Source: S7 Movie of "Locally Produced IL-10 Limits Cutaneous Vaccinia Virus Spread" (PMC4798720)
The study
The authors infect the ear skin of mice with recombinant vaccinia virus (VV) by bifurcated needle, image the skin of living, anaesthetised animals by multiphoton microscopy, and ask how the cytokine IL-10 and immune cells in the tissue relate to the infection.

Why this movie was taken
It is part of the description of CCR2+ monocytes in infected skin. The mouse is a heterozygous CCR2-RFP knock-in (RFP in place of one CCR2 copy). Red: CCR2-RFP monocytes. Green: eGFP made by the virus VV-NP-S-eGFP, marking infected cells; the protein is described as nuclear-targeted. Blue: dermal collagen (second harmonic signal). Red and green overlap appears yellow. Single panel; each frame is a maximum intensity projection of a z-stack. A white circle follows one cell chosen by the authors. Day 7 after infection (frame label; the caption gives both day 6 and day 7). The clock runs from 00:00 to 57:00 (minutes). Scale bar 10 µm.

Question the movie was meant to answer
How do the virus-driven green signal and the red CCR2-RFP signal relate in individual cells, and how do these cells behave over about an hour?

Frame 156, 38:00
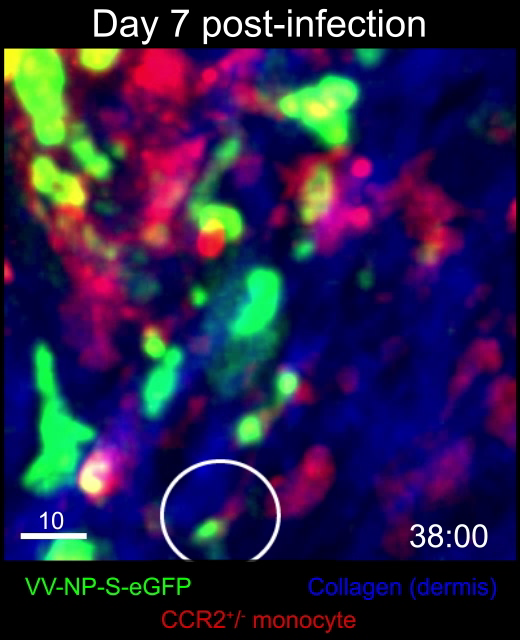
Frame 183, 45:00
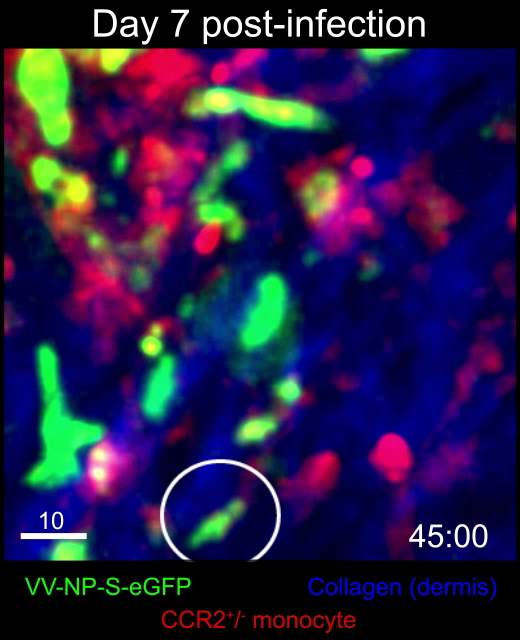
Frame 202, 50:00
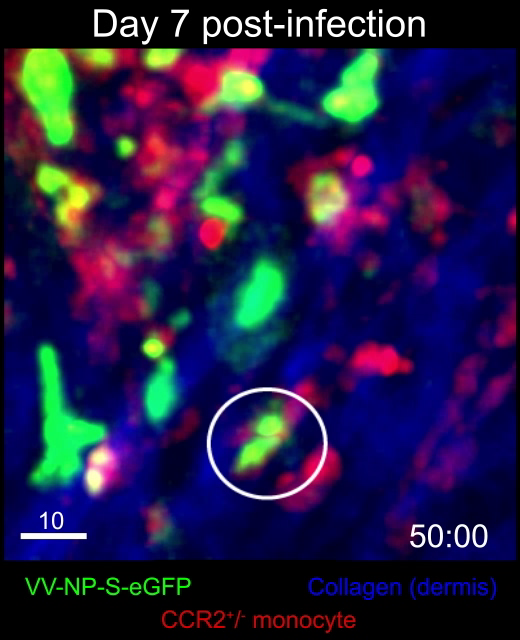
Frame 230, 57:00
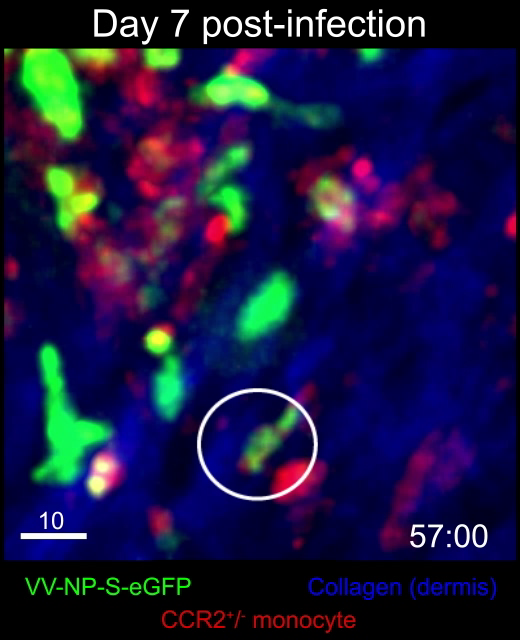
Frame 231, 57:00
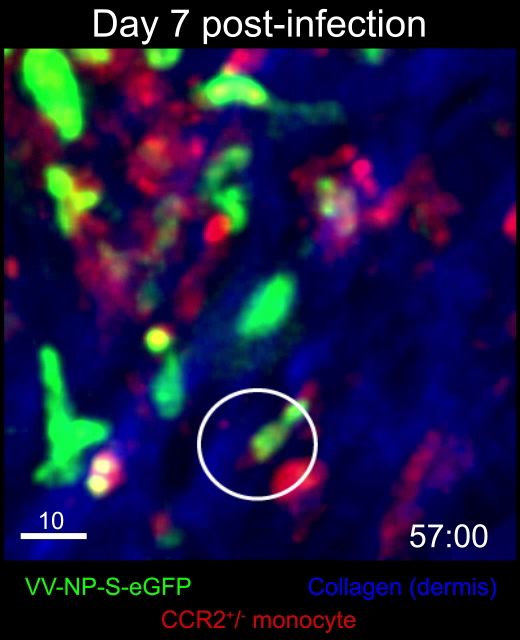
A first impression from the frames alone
A dim eGFP oval appears around a bright core, and the core shifts within it. Frames: until about 34:00 the cell is one sharp bright body. By 37:00-38:00 a smooth dim oval about twice as wide surrounds it, and the oval is fainter by 57:00. The core becomes crescent-like about 39:00-42:00, lies near one side of the oval, then rounds, and the halo's wider side changes between 38:00, 45:00 and 57:00. Established: the background describes the reporter as nuclear-targeted. Inference: the core may be a nucleus and the halo cytoplasm receiving leaked reporter, which would suggest a late stage of infection or loss of nuclear integrity. A second dim cell moving underneath is a strong alternative.

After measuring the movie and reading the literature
Dim cell body partly unveiled around bright core
In one infected cell in living mouse skin, a faint green zone that seems to appear suddenly around a bright core was largely there before, and became obvious as overlapping cells moved off and its outline grew rounder and somewhat brighter in places.

This rests on one cell in one movie. The tests that would decide it could not be run: there are no single planes, no nuclear or membrane label, and over half of the core is saturated. What follows is what the projection can bear.

The cell sits at the edge of a monocyte-rich focus. Late in the movie it looks like a bright, slightly kidney-shaped body inside a dim oval; early on, like a bright body alone. Is the oval new?

Largely not. Brightened frames show dim green around the core from the start. In pixels free of red, five of eight directions can be compared before and after: one gains clearly (lower right), one slightly (left), two show no clear gain, and one loses. The other three are hidden early. Meanwhile the red-overlapped part of the dim zone falls from about 0.53 to 0.14, and a motile cell leaves the lower side. So overlap clears just when the oval becomes striking.

Unmasking is not the whole story. After frame 131 the left rises from 50 to 69, the upper left from 49 to 59 and the lower right from 30 to 39 in clean pixels, and the outline becomes more compact. Rounding, tilt, a depth change or added reporter could each do this; none was tested.

Is it one cell? The core moves by micrometres while collagen hardly does. The dim edge follows it in four of five directions, not on the left; part of the right edge is blur. Three of three usable neighbours do not follow, though at a shorter lag. Unselected red in the zone is low, so it is probably not a monocyte. I favour nucleus plus cell body, as inference; a second dim cell stays possible.

Does the nucleus leak? Not shown. Local brightening is compatible with it, but other directions do not gain, and the later fall of core and halo is shared by red, green and collagen across the field. The reporter also fills a neighbour's process, here and in Fig 7D, so a faint cytoplasmic share is ordinary.

The source paper uses this field (Fig 7E) only for motile infected monocytes. The nearest paper I opened, PMC6249643, shows rounding and contraction of vaccinia-infected cells in culture; at most an unproven in vivo example is left as new. None of three opened movies can test it.

Verdict: a real dim zone, probably this cell's own body, whose sudden appearance is largely unmasking; leakage and loss of nuclear integrity are unsupported rather than excluded.

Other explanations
(1) Reporter leaks from a failing nucleus (first reader): about 0.15. For: dim zone brightens in 3 clean sectors after frame 131; halo mean rises slightly, 38-44 to 46-47. Against: below, right and upper right show no lasting gain; summed halo does not rise above its early values (3.0-4.2e5 before frame 80, 2.6-3.1e5 in 138-193, early values inflated by overlapping cells); later core and halo fall together, with the field. The decisive test, core loss at onset, cannot be run: 55-62% of core pixels are saturated.
(2) Separate dim cell above or below: about 0.2. For: projection of up to 150 um at 3-um steps if the standard time-lapse setting was used; left edge does not follow the core. Against: 4 of 5 rays follow it.
(3) Focus or tilt change, or core glare, as main cause: about 0.1. For: rocking core, one-sided gain. Against: asymmetric, textured, bounded zone; the bright branched cell gains no fringe (3284 to 2130 px).
(4) Late fading by bleaching or focus rather than biology: about 0.8. For: red, green and collagen all fall; a neighbouring spindle cell loses about half its integrated green. Against: the top-left cell falls much less, from about 1.0 to 0.88 million, but it is saturated.

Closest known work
PMC6249643 (opened, passages), the nearest: live vaccinia-infected HeLa cells round, contract, bleb and change volume. Same: outline change of infected cells over tens of minutes. Differs: culture, no nuclear reporter, known infection time. Left as new: at most one possible in vivo example, unproven.
PMC5425256 (opened, passages): vaccinia F11 drives RhoC-ROCK contraction in culture; mechanism not tested here.
PMC4798720 (source, opened): same movie, dim zone not described.
PMC4962089 (not opened, abstract opening only): reporter mixing after nuclear rupture in lamin-deficient cells, the kind of event rival 1 needs; no virus.
Searches in checks returned no report of this in infected skin.

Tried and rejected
Core loss against halo gain at onset: not measurable, core saturated. First segmentation jumped to the passing cell (about frames 25-45 and 97-130); rerun by backward tracking and eroded seeds, still merged in about frames 101-110. Control track of the lower-left cell latched onto the scale text; replaced by a fringe area. Red-against-green regression in the ring preselected low-red pixels, so it is not used as evidence that the zone lacks red; the unselected ring red is used. Blue excess: uninformative, collagen shares the channel. Halo-centroid co-motion was partly circular; repeated with rays from a fixed tissue point. Not run: neighbour co-motion at the same 4-frame lag (call budget nearly spent).

